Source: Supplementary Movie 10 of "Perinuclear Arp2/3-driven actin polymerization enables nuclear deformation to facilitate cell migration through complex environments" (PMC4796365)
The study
The authors film mouse bone-marrow-derived dendritic cells (immune cells) migrating on their own through microfabricated channels, about 7 µm wide, that contain narrow constrictions. They test what parts of the cytoskeleton do when a cell and its nucleus meet a constriction.

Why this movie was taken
It compares control cells (DMSO, the drug solvent) with cells treated with 50 µM CK666, an inhibitor of the actin nucleator Arp2/3. Immature dendritic cells express LifeAct-GFP (green, labels F-actin); Hoechst (red) labels DNA and so shows the nucleus. Constrictions are 15 µm long with a 2 × 3.5 µm cross-section. The file is a series of clips with text cards: a control movie followed by a close-up of one cell, then a CK666 movie followed by close-ups of two cells. Time is printed as hours:minutes and may restart with each clip; the frame interval is not stated. A 15 µm scale bar is printed in the last close-up.

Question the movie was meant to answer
Does inhibiting Arp2/3 change where F-actin is found in the cells, or how the cells and their nuclei behave at constrictions?

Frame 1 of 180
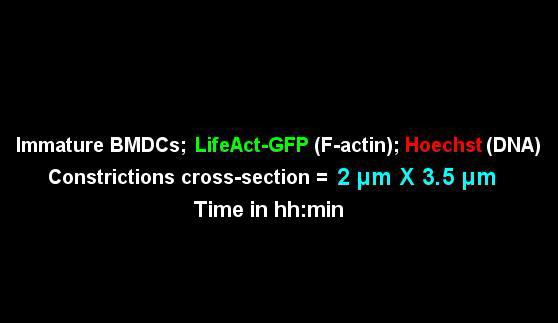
Immature dendritic cells patrol tissues and must squeeze through gaps narrower than their nucleus, the largest and stiffest object they carry. In other work on confined dendritic cells, actomyosin contraction drives the cell body forward, while Arp2/3, which nucleates branched actin, builds the protrusive network at the front and can also assemble actin elsewhere in the cell. The cytoplasm deforms easily; the nucleus resists because of its chromatin and the lamina beneath its envelope. A 2 × 3.5 µm opening has an area of about 7 µm², well below the cross-section of a relaxed nucleus several micrometres wide, so the nucleus has to elongate to enter, and the cell must push, pull or locally squeeze it.

LifeAct-GFP will report where filaments accumulate, and Hoechst the position and shape of the nucleus. CK666 holds Arp2/3 inactive, leaving filaments made by other nucleators such as formins. If branched actin helps deform the nucleus, treated cells should lose an actin pool near it and stall or turn back at constrictions; if it serves only the leading edge, passage might be spared.

No cell is visible yet: this opening card only names the cells, labels and constriction size, so it says nothing about either condition.

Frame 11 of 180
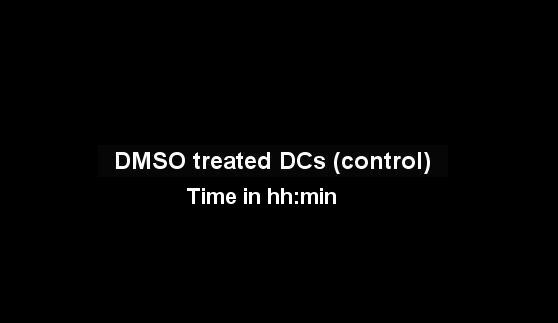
No cell has appeared yet; this second card only announces that the coming clip shows control dendritic cells given DMSO, the solvent that carries CK666. Arp2/3 should be fully active in these cells, so they set the baseline: where F-actin normally gathers as the nucleus meets a constriction, how far the nucleus elongates, how long it stays inside, and how often a cell backs out instead of passing.

Because DMSO is present in both conditions, a later difference is more likely to come from the inhibitor than from its solvent. The most telling thing to watch in these controls is whether LifeAct-GFP stays at the cell front or also builds up beside the nucleus while it is being squeezed, since only the second would suggest that actin acts on the nucleus locally.

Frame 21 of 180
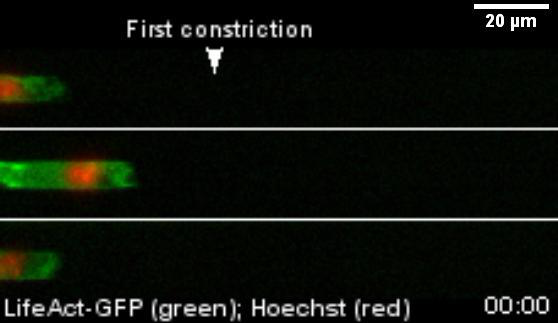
Three control dendritic cells sit in the 7 µm channels at 00:00, before any has touched the first constriction, so they show the actin and nuclear layout of confined but unsqueezed cells. Each fills its channel wall to wall. The middle cell is nearest, its leading end about 15 µm short of the mouth, while the other two are roughly 35 µm away; that they are heading toward it is inferred from a single time point.

In the middle cell the nucleus is compact, nearly as wide as the channel, and lies less than 15 µm behind the leading end. A 2 µm gap would therefore force it to deform strongly. LifeAct-GFP marks the leading edge and cortex, plus brighter patches well behind the nucleus, possibly a contractile rear or actin around internalised vesicles. No distinct F-actin pool surrounds the nucleus yet, so any that appears at the constriction would be a response to squeezing.

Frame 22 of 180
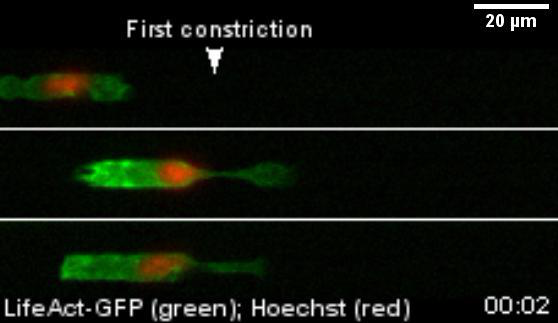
The cytoplasm of two control cells has entered the first constriction ahead of the nucleus, as expected if the nucleus is the part that resists. In two minutes, the middle cell's front advances about 40 µm and widens again beyond the gap, joined to the cell body by a thin neck. Its nucleus travels only about 25 µm and now sits at the entrance, its leading side starting to taper. The lower cell has also threaded a slender process through, with its nucleus just reaching the mouth. The upper cell advances less and has not arrived, but all three now clearly move toward the constriction, confirming the direction inferred earlier.

In the middle cell, LifeAct-GFP remains brightest behind the nucleus, consistent with a contractile rear pushing forward, though the label cannot show force. No distinct F-actin pool surrounds either nucleus yet. The neck looks dim partly because it holds so little cytoplasm.

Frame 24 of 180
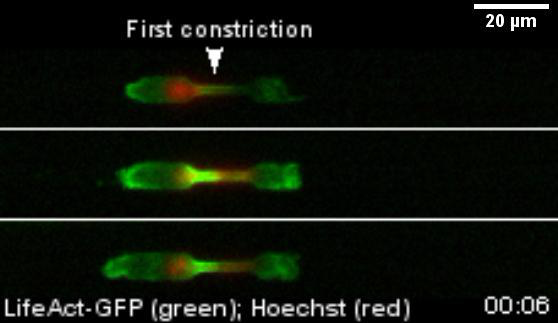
Two control cells now build a dense F-actin pool around the nucleus just as it is squeezed, the local response the baseline needed to reveal. At 00:04 the middle nucleus has only its tip in the mouth and its neck is still dimmer than the cell body, while its front briefly draws back about 5 µm. By 00:06 it is stretched thin through most of the 15 µm constriction. LifeAct-GFP has risen to at least 2.5 times the cell-body level in the entrance third of the neck, along the trailing part of this nucleus, while the part ahead stays dimmer. The lower cell repeats the pattern, with a thin nuclear strand inside and some DNA still outside. So little cytoplasm fits there that the brightness points to real actin enrichment.

Arp2/3 probably nucleates this pool, whose growth could press on the nucleus; actin compacted or swept there by flow remains possible. The middle cell's rear loses its bright patches, perhaps redistributing actin. The upper cell already has a thin DNA tip inside, with F-actin about 1.5 times its body level beside it. At 00:02, before DNA entered, the other two necks were only about half as bright as their cell bodies, so cytoplasmic entry alone does not seem to trigger a strong pool.

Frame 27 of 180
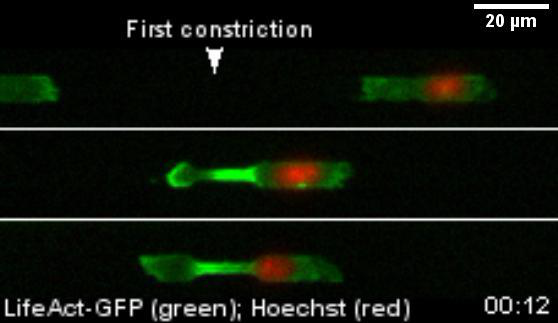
All three control nuclei complete the constriction, so squeezing delays these cells without stopping them. The upper nucleus goes from a thin tip inside the gap at 00:06 to fully through and rounded by 00:08, and its cell then travels at about 10 µm/min. The middle nucleus emerges between 00:08 and 00:10, the lower one by 00:12. Each recovers a compact shape within a frame or two of release, suggesting largely elastic deformation.

The F-actin pool outlasts the squeeze. LifeAct-GFP stays bright in all three necks after DNA has left, and in the middle cell it intensifies toward the exit, behind the nucleus. The pool therefore does not need a nucleus inside to persist; it may follow the nucleus, disassemble slowly or help draw the rear through. The middle cell's rear cap is bright while its rear shrinks, consistent with contraction.

The upper cell passes fastest and its neck looks faint, but the whole cell is dim: at 00:08 its neck F-actin is about 2.5 times its own body level, much as in the other two. Its speed therefore does not show that a weak pool is enough, and two-minute sampling could miss how each pool rises.

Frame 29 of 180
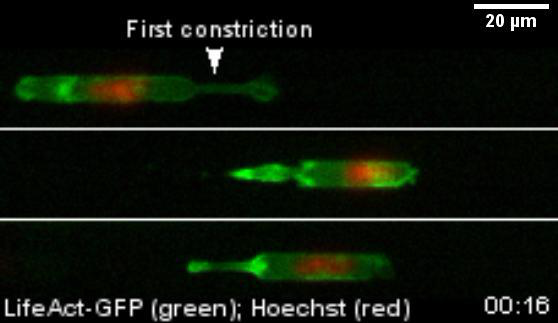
The middle and lower control cells are now retracting their rears, well after their nuclei have passed. The middle cell's trailing bulb is gone by 00:14 and its tail has nearly left the gap by 00:16; the lower cell's bulb shrinks to a small knob. Meanwhile the F-actin pool separates from the nucleus. In the middle cell a bright rod is still in the constriction at 00:14 while the nucleus moves ahead, and by 00:16 the lower neck has dimmed, leaving a bright collar at the exit. This argues against a pool that simply follows the nucleus, and fits slow disassembly or a late role, perhaps with myosin, in drawing in the tail.

The lower nucleus lengthens again in the wide channel, so the compact shape I took as elastic recovery was not its final shape.

A fourth cell has threaded its front through, its nucleus still over 10 µm short. Its weak neck F-actin again suggests cytoplasmic entry alone is not enough to build the pool.

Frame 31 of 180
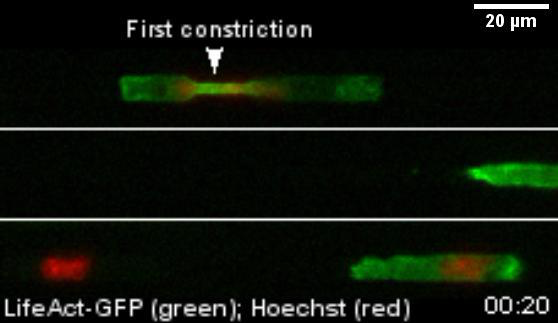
The fourth control cell now links its actin pool to nuclear entry. At 00:16 its cytoplasm had threaded the constriction with only weak F-actin; at 00:18, with a thin nuclear tip entering, LifeAct-GFP is already bright around that tip. By 00:20 the nucleus spans the gap, drawn out from about 15 to about 24 µm with DNA bulging at both ends, and the enrichment extends along the constricted part. The bright patch behind the nucleus fades meanwhile, so redistribution remains possible alongside new nucleation, probably by Arp2/3.

The two cells that passed earlier withdraw their tails and run on. The lower cell's exit collar disperses by 00:18, and by 00:20 F-actin forms a cap at its leading edge, a return to a front-enriched layout. The middle cell keeps a bright rear as its tail retracts, so recovery varies.

Behind the lower cell, another nucleus advances in a cell whose LifeAct-GFP is barely above background. That cell probably expresses almost no reporter, so it can report nuclear passage but little about actin.

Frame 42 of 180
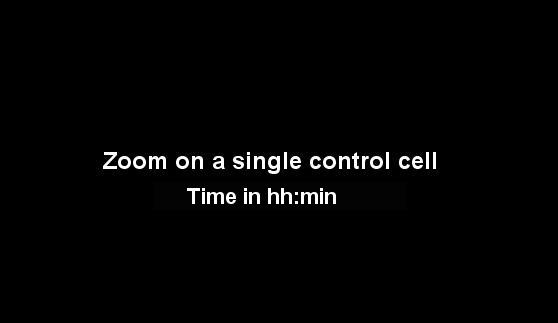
Control cells keep passing this constriction. The fourth cell's nucleus is out by 00:22 while F-actin stays in the neck behind it, shifted toward the exit and more than twice the cell-body level; by 00:24 its tail is almost clear. Neck actin therefore outlasts the nucleus in this cell too.

A fifth cell brightens its neck before any DNA is in it: at 00:30 the threading front carries F-actin about 1.5 times body level near the exit, which fades by 00:32 as the front widens beyond the gap and F-actin gathers around the nucleus at the mouth. A front growing inside the gap can thus brighten the neck, though less than a squeezed nucleus does. At 00:34 the nucleus bulges from the exit with DNA still in the neck, and F-actin behind it reaches about four times body level. By 00:36 the DNA has gone, yet F-actin fills the neck at its brightest, then remains in the withdrawing tail at 00:38, again fitting slow disassembly or a role in retraction.

The barely labelled cell pushes a faint process into the gap, its nucleus stopping about 10 µm short, then moves back about 27 µm. Turning back can thus occur without Arp2/3 inhibition, and before nuclear squeezing. The card now introduces a control close-up.

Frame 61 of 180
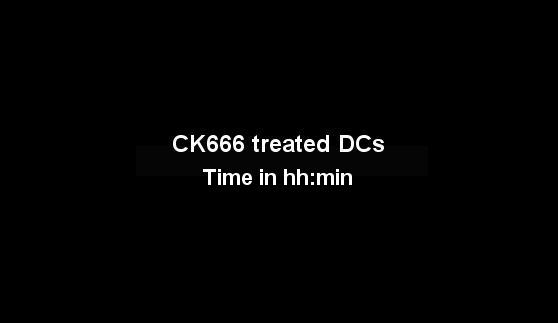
The control close-up places the F-actin pool along the flanks of the squeezed nucleus. Before DNA enters, the threaded neck is no brighter than the cell body (00:02). As the nucleus becomes a strand at 00:04, F-actin doubles at the entrance, and by 00:06, with most DNA bulging from the exit, it reaches about four times body level in the entrance third, partly as two lines near the walls, as expected for actin between nuclear envelope and cortex. That position would let growing filaments press inward. Force is not shown here, but calculations from nuclear shapes of dendritic cells in similar channels give inward forces on the sides of the nucleus (PMC8177636).

At 00:08 the nucleus has just emerged and the two lines fill the whole neck; by 00:10 the neck is dim although tail cytoplasm still occupies it until about 00:14. The strong pool thus outlasts the squeeze only briefly here and disappears before the tail has left, which weakens a general role for it in late retraction. The shrunken rear carries a bright F-actin cap, which could contract the tail forward. This may be a cell already seen, so it might not be independent evidence.

The card now introduces CK666-treated cells: if Arp2/3 builds the pool, they should lose it when their nuclei enter.

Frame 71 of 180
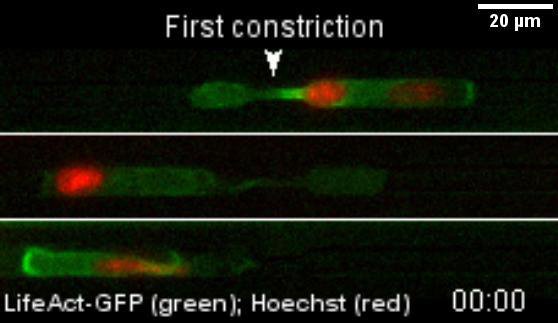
Arp2/3 inhibition does not stop dendritic cells from sending cytoplasm through the constriction. At 00:00 of the CK666 clip, the middle cell spans the gap with a dim, thin neck and a widened end beyond, while its compact nucleus lies far back, roughly 40 µm from the mouth if it is heading the same way as the controls. Its evenly dim neck matches controls whose nuclei had not yet entered.

The upper channel complicates the prediction of a lost pool: LifeAct-GFP is about three times the cell-body level in the third of the neck beside a rounded nucleus, just where a faint tip of DNA tapers into the gap. Inhibition may be incomplete, or formin-made filaments may be compacted there. Travel direction is unknown, so this nucleus could be emerging or about to enter. A second, dimmer nucleus means either a binucleate cell or two cells in contact.

The lower cell has a strong F-actin cap at its presumed rear, and its nucleus tapers forward with overlapping F-actin, apparently before the gap. One time point cannot show stalling.

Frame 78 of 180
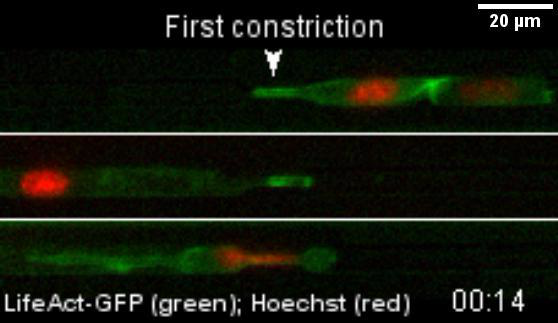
With Arp2/3 inhibited, two nuclei start to enter the constriction and come back out, but only one does so without an F-actin pool. The lower cell's nucleus reaches the mouth by 00:02, sends a thin DNA strand through by 00:04, is back outside and compact at 00:06, then re-enters by 00:14. Unlike the controls, its neck stays dimmer than its cell body beside both strands, as expected if branched actin builds the pool and helps complete passage. The outcome of the second attempt is still open.

The leading upper cell, which faces the opposite way, behaves differently. At 00:06 and 00:08 its nucleus pushes a short DNA tip into the gap, and LifeAct-GFP there rises to two to three times body level, partly as two lines. At 00:10 the DNA is out and the neck is dim. This treated cell can therefore build a pool that comes and goes with the nucleus. It then draws its front in as its nucleus backs off about 15 µm. A bright F-actin band between the two nuclei favours two touching cells.

The middle cell withdraws its front about 20 µm while its nucleus backs away, never having reached the gap. Its last tip in the neck brightens, so retraction can probably compact filaments there without nuclear squeezing.

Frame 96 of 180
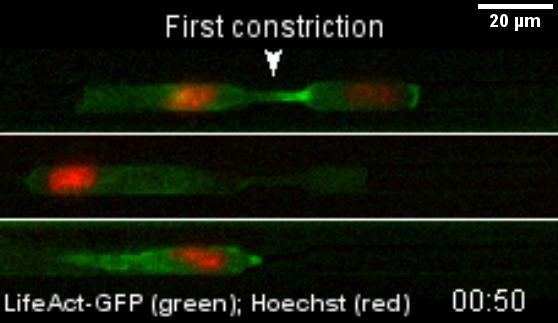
With Arp2/3 inhibited, a nucleus can still pass, slowly, and with an F-actin pool around it. The leading upper cell re-extends its front; DNA tapers in at 00:30, forms a strand by 00:36, spans the gap at 00:42 and is out by 00:48. That is roughly 16 minutes, against two to six in controls. While DNA fills the gap, neck LifeAct-GFP is about 2 to 2.5 times body level and lies as two lines flanking the strand, within the control range. CK666 has not removed the pool in this cell; residual Arp2/3 activity, other nucleators or compaction could explain it, and its presence did not make the squeeze fast.

A bright F-actin crescent at this cell's rear, against the second cell, advances to the mouth and is drawn into the neck by 00:50, so the bright neck is then probably its own contracting tail. Separation from 00:16 to 00:22 confirms that there are two cells.

The lower cell's second attempt fails by 00:16. It tries again at 00:22 and 00:30, each time inserting a shorter DNA tip with no bright neck, then drifts back as its process shortens to a bright-tipped nub. The middle cell withdraws fully, then rethreads its front by 00:50, its nucleus still about 40 µm short. Protrusion therefore survives inhibition, while completing nuclear entry seems less reliable in these few cells.

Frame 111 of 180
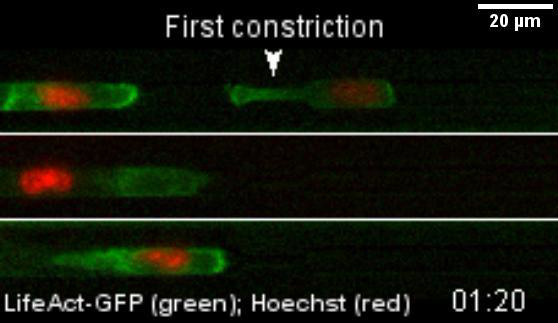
With Arp2/3 inhibited, the cell that passed is held by its own tail before it gets away. Its nucleus has been free since 00:48, but a bright F-actin rod, probably its compacted tail, stays in the neck until 01:04 and shifts toward the far side. As the cell stretches, its nucleus lunges about 28 µm forward by 01:06 and recoils about 18 µm by 01:08, when the tail is out and rounds into a bright rear. Controls cleared their tails in well under 10 minutes. By 01:20 this cell has jumped about 25 µm onward, so fast migration survives inhibition.

The second upper cell, recognisable by its dimmer nucleus, follows it without passing. It fills the gap with its own front, and its nucleus reaches the mouth by 01:10, perhaps with a faint tip of DNA inside. Its neck F-actin stays at or below body level, and the nucleus backs off by 01:16. A strong rear cap faces away from the gap, so this cell may push without being able to deform its nucleus.

The middle cell draws its front back through the gap by 01:18, and its nucleus never reached the mouth. The lower cell pulls out its nub and ends about 5 µm short, with F-actin capping the end facing the gap. As it backs away, that cap may mark a contractile new rear.

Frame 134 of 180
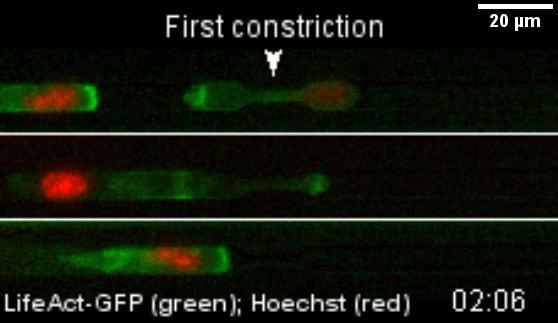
With Arp2/3 inhibited, the cells stay mobile but no further nucleus gets through. The second upper cell nearly pulls its front out of the gap at 01:28, then threads it again by 01:36 and widens it into a lobe on the far side. Its nucleus is at the mouth from about 01:42 and stays there to 02:06, sending in at most a faint DNA tip. Neck F-actin rises only slightly above body level, at 01:42 and 02:04, when the tip is visible. Over the same period its F-actin cap fades from the end behind the nucleus and builds at the lobe, as if the cell were exchanging rear for front while the nucleus is stuck.

The cell that passed stays beyond the gap and moves slowly farther from it, with F-actin at its trailing end, so it gives no sign of returning.

The middle cell threads its front for a third time by 01:44. Its nucleus advances about 20 µm by 01:58 but remains over 30 µm short, then falls back as the front shrinks to a bright-tipped nub. Unstable polarity could explain these reversals as well as a failure to squeeze the nucleus.

The lower cell stays parked a few micrometres short with its F-actin cap intact, which weakens my reading of that cap as a new rear driving retreat.

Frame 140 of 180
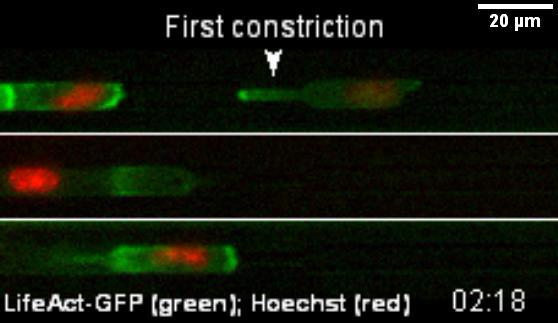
With Arp2/3 inhibited, the second upper cell gives up with its nucleus still at the mouth. Its lobe beyond the gap keeps the F-actin cap until 02:16, then collapses into a thin process by 02:18, while the nucleus moves about 12 µm back from the mouth and a pointed new end extends on the retreating side. Because the cap had already changed ends before the nucleus moved, polarity reversal probably drives this retreat. The cap probably contracts the lobe as a rear, though the label cannot show force. Neck F-actin stays modestly raised, at most about 1.7 times body level at 02:08, and is still above body level at 02:18 with no nucleus near, so neck F-actin can also rise during retraction.

The middle cell abandons its third attempt: its front leaves the gap by about 02:12, and its nucleus retreats about 8 µm, again without having been squeezed. The cell that passed drifts about 8 µm back toward the gap with F-actin at both ends, so passage has not fixed its direction. The lower cell stays parked near the mouth. No nucleus is properly squeezed here, so the nuclear pool remains untested in this interval.

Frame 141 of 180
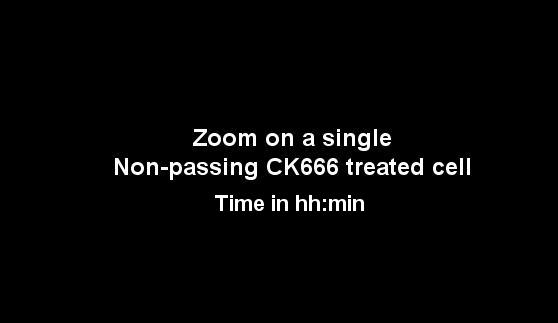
No cell is visible; the card announces a close-up of one CK666-treated cell that does not pass. The authors chose it for that outcome, so it can show how a cell fails with Arp2/3 inhibited, but not how often. It may also be a cell already seen, such as the lower one.

The treated cells have so far failed in three ways. The middle cell's nucleus never reached the mouth, which points to unstable polarity or weak forward transport. The second upper cell's nucleus sat at the mouth, barely entered and retreated. The lower cell's nucleus sent strands into the gap and came back out, as expected if the cell could not keep deforming it. Only the last kind tests the nuclear actin pool, and there the neck stayed dim, whereas the one treated nucleus that passed had a pool. The telling observation will be whether LifeAct-GFP builds along the flanks of a nucleus that is actually inside: a dim neck there would support a pool made by Arp2/3, while a bright one would suggest that actin enrichment alone does not ensure passage.

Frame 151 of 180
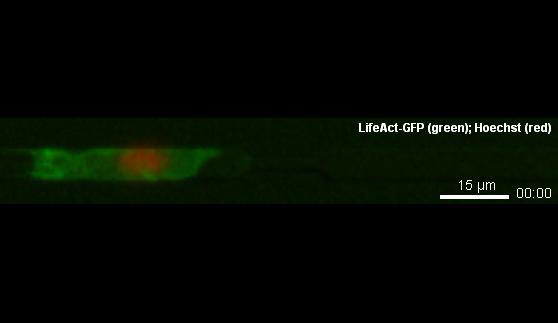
With Arp2/3 inhibited, this dendritic cell still holds an elongated shape about 40 µm long, fills the 7 µm channel and keeps F-actin at its cortex, so the inhibitor has not dismantled its actin as a whole. LifeAct-GFP is brightest at the end away from the constriction, probably a contractile rear built from filaments that do not need Arp2/3, and weaker along the walls and at the slanted end facing the gap. A very faint lobe reaches from that end almost to the mouth; it could be a thin, actin-poor protrusion or unrelated material.

The nucleus is rounded, about 10 µm long and nearly channel-wide, and lies roughly 18 µm short of the mouth. It is not yet squeezed, so the absence of a distinct F-actin pool around it matches unsqueezed controls and says nothing yet about the drug. Direction is unknown from one time point. The tapered nucleus of the lower cell at 00:00 does not match, so this is another cell or a restarted clock.

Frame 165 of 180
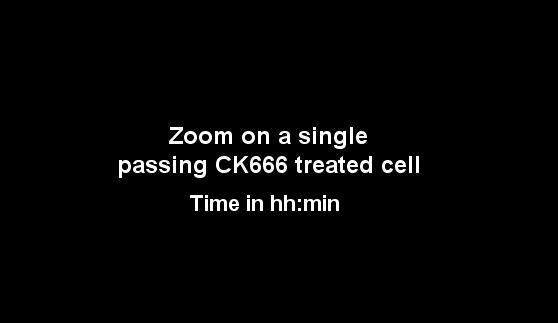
With Arp2/3 inhibited, this cell pulls a nuclear strand almost through the constriction yet cannot bring the rest of the nucleus after it. It threads its front by 00:04, with the nucleus at the mouth by 00:06. As a DNA tip enters at 00:10, an F-actin patch appears just ahead of it in mid-neck, nearly twice body level; it has gone by 00:14, when the strand spans nearly the full 15 µm while much of the DNA stays outside. LifeAct-GFP is then about 1.5 times body level at the nuclear taper and below body level along the strand, against two to four times in the control close-up. The pool thus seems reduced and brief rather than absent. Residual Arp2/3, formin-made filaments or compaction could supply it.

The cell changes polarity before the nucleus recoils. At 00:16 F-actin brightens at the far end of the front lobe, which starts to draw in, while the strand is still full length. By 00:18 the lobe is round with a strong cap and the strand has shortened; by 00:20 the nucleus is compact and outside, and by 00:22 almost all cytoplasm has withdrawn. The cap probably contracts as a new rear, with nuclear elasticity helping the strand recoil. This order suggests reversal started the failure, though the stalled nucleus could have provoked it.

The card introduces a treated cell that passes, so failure is not obligatory.

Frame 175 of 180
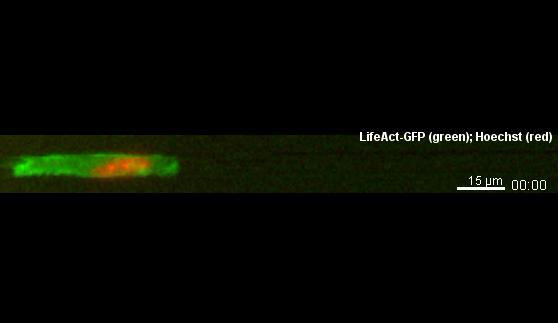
With Arp2/3 inhibited, this dendritic cell, chosen because it will pass, still fills the 7 µm channel and keeps its cortical F-actin. It is about 50 µm long, with LifeAct-GFP brightest at one end, probably a contractile rear, and a smaller enrichment at the opposite tip. If that tip leads, front actin persists too, made by formins or by residual Arp2/3.

The nucleus lies about 9 µm behind that tip and is already elongated: nearly 20 µm long and set obliquely, against roughly 10 µm in the cell that failed. A slimmer or more deformable nucleus close to the front might favour entry, but one cell of each kind cannot show this. Only a small F-actin patch overlaps the nucleus, with no flanking pool, as expected before squeezing.

The constriction cannot be made out and direction is unknown. The upper cell at 00:00 had a rounded nucleus beside an occupied neck, so this is another cell or a restarted clock.

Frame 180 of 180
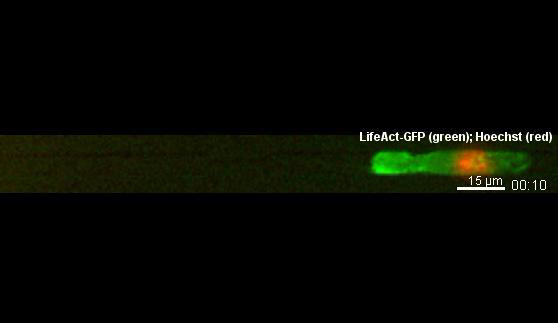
With Arp2/3 inhibited, this cell passes as fast as the controls and without a strong nuclear actin pool. The slow passage seen earlier is therefore not a necessary effect of the drug. Its front enters by 00:02, its nucleus is a strand about 25 µm long across the gap at 00:04, and by 00:06 the nucleus is out and compact. At 00:04 LifeAct-GFP along the strand is dimmer than the average of this rear-heavy cell, so other forces probably suffice here, though two-minute sampling could miss a brief peak.

After the DNA leaves, F-actin lines the neck walls and brightens at its exit, again uncoupling neck actin from squeezing. The rear stays strongly enriched as it shrinks and is drawn through by 00:10, consistent with contraction pushing from behind, while the front stays dim. The cell averages about 11 µm/min.

Overall, treated nuclei vary: this one passed with little flanking actin, two others were squeezed with little or a reduced pool and came back out, and the slow passer in the CK666 clip had a pool within the control range. Arp2/3 therefore probably makes passage more reliable, but the pool neither predicts success nor is always lost. These few selected cells cannot establish how often.

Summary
Dendritic cells thread deformable cytoplasm through a constriction first; the stiffer nucleus then has to be drawn out or pressed into a strand. In the control clip, fronts entered by 00:02. As nuclei were squeezed, F-actin rose around the constricted part, from about half the cell-body level to two to four times it. The first three nuclei were through and compact by 00:12, a fourth by 00:22 and a fifth by about 00:36. Rears then retracted, probably by contraction, and neck actin often outlasted the nucleus.

With Arp2/3 inhibited, cells still threaded their fronts and moved. The leading upper cell's nucleus entered briefly at 00:06–00:08, came out, then passed slowly (00:30–00:48); its tail cleared about 20 minutes later and it moved on. The second upper cell's nucleus stayed at the mouth for long periods and retreated by 02:18. The lower cell's nucleus entered four times by 00:30 and always came back out, and the middle cell threaded three times by 01:44 without its nucleus reaching the mouth. In the close-ups, one cell's nuclear strand recoiled by 00:20, while another's nucleus passed by 00:06, as fast as controls. Arp2/3 therefore probably makes nuclear passage more reliable without being strictly required.

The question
Partly. Controls enrich F-actin around nuclei inside the gap (frames 24, 31 and 38), along the flanks in the close-up (frames 54–56). Treated cells differ from one another: no enrichment beside the lower cell's strands (frames 73 and 78), a reduced pool in the failing close-up (frames 156–160) and little along the fast passer (frame 177), but a flanking pool within the control range in the slow passer (frames 89–92), which also came and went with its first nuclear entry (frames 74–76). CK666 therefore did not abolish the pool in every cell. Cortical and rear F-actin persist. The clearer difference is behaviour: treated nuclei often stall or come back out. All five well-labelled control cells followed here passed, but a barely labelled one turned back, and in another recording of DMSO cells (Movie 9) one backed out after about ten minutes with its nucleus at the mouth and bright neck F-actin. Selected cells, two-minute sampling, incomplete inhibition and possible differences in expression or display prevent estimates of frequency or actin amount. Force on the nucleus is not shown.

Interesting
First, neck F-actin can outlast nuclear passage (frames 27, 32, 39 and 56) and brighten without a nucleus, as a control front threads (frame 36) or a treated front retracts (frame 79). It may disassemble slowly, be compacted or help withdraw the tail. The persistence is clear, its role uncertain. Photobleaching could measure turnover, and acute myosin inhibition after nuclear release could test retraction.

Second, a treated nucleus spanned nearly the whole gap yet recoiled, and F-actin capped the front lobe one frame before the strand shortened (frames 158–160). The second upper cell likewise moved its cap to the other end before its nucleus retreated (frames 128–140). The order is visible at two-minute steps; that polarity reversal causes the failure is a guess, since a stuck nucleus could trigger reversal. Faster imaging of myosin and nuclear shape, with lamin A/C depletion to soften the nucleus, could separate them.

Third, treated cells repeatedly threaded and withdrew their fronts before their nuclei reached the gap (frames 71–140), suggesting that Arp2/3 might stabilise polarity as well as help squeeze nuclei. My confidence is low, because control cells also sometimes reverse. Counting reversals in straight channels with and without CK666, and in Arp2/3-deficient cells, would test this.

